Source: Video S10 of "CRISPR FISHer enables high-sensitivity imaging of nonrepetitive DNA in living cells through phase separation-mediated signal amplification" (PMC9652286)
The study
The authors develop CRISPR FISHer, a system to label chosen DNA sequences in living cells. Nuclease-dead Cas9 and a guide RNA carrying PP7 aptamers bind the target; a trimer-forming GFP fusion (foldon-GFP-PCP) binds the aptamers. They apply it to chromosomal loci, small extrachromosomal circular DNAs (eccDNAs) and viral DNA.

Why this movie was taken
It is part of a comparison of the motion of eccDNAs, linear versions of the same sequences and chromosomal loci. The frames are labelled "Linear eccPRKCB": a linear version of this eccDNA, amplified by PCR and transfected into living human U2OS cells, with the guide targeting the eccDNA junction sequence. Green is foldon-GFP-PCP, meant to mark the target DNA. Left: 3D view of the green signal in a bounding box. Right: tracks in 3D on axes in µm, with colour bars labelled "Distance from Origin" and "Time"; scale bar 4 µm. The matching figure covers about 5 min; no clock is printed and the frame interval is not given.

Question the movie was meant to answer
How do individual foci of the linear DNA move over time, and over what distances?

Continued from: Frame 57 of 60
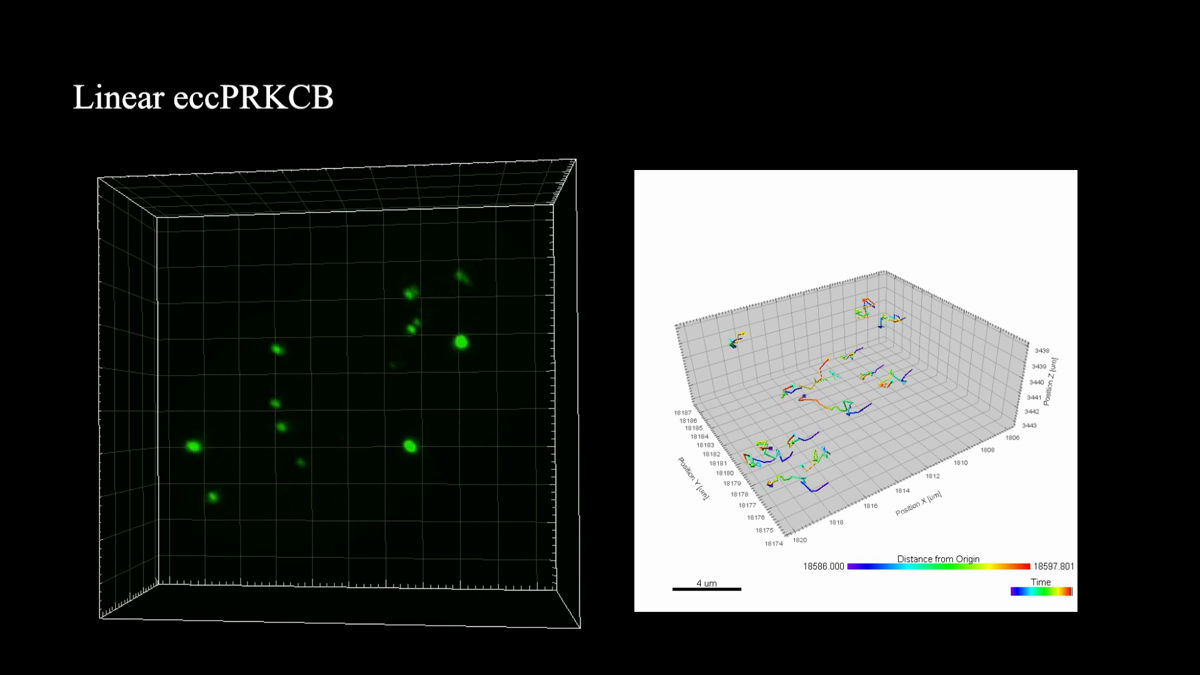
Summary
In a living U2OS cell, dead Cas9 and its guide should mark transfected linear eccPRKCB DNA, and foldon-GFP-PCP gathers on the guide's aptamers to make bright foci. No clock is printed, so times are frame numbers. The 60 frames hold only twenty distinct time points, each repeated for about three frames; if the recording covers about 5 minutes, they are roughly 15 s apart.

Fifteen foci are present at frame 1. Most first drift together, probably carried by the nucleus, the cell or the stage, and individual motion is clear by frame 9, when a dim lower left focus has jumped. The dim fragment that starts left of the large lower right focus reaches the left-hand pair (frames 9–18), stays nearby, breaks away (33–36) and keeps roaming. Two lower left foci become one by frame 24, with their combined signal conserved, and two upper right foci merge into one patch by frame 45; neither separates lastingly. Thirteen foci are resolved at frame 57. Another upper focus travels about 1.5 µm between frames 45 and 54, while the left-hand pair holds its spacing throughout.

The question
The movie answers this partly. Single foci move unevenly: smaller steps are broken by jumps of roughly 0.8 to 2.3 µm between successive time points (within frames 3–9, 9–18, 33–36, 36–45, 45–54). From frame 1 to frame 57, net projected shifts run from about 0.6 µm for the faintest focus to about 3.3 µm for the most mobile upper one, on a scale matched to the track axes. Shared drift makes up about 1 µm of this and was not visibly subtracted. Relative to it, the left-hand pair moves only about 0.2 to 0.4 µm, whereas the dim roaming fragment and the mobile upper focus move about 2 µm or more. Depth is hard to read and sampling is sparse, so diffusion coefficients cannot be derived reliably. Comparison with circular DNA or chromosomal loci needs the other movies. Because the guide reads the junction, fragments that circularised in the cell would look the same.

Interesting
1. Two pairs of foci meet and stay together (by frames 24 and 45). I am fairly sure of the lower left pair, whose signals add up, and less sure of the upper right pair, whose peak does not rise and whose total later falls. Fragments may be end-joined or bridged by the trimeric reporter. The labelling method is also described as amplifying signal through phase separation (PMC12805899), so labels could coalesce without the DNA joining. Two-colour fragments, a non-trimerising reporter and DNA-PK inhibition would separate these explanations.

2. Some fragments linger, then jump (frames 9–18, 33–36, 45–54). They may escape chromatin pockets or release transient contacts. The jumps are clear, the cause is a guess. Faster imaging with a chromatin marker and drift correction could show whether pauses match dense chromatin; ATP depletion would test for active transport, although it also compacts chromatin.

3. Brightness does not clearly predict mobility. The three large foci each shift roughly 1.4 to 1.5 µm overall, within the range of dimmer ones. The faintest has the smallest net shift, but it moves about 0.5 µm relative to shared drift, more than the left-hand pair, and its apparent standstill around frames 9–27 is a repeated image from video compression. Counting DNA copies by FISH after tracking, across many cells, would test whether copy number matters and reveal whether the large foci contain DNA at all.

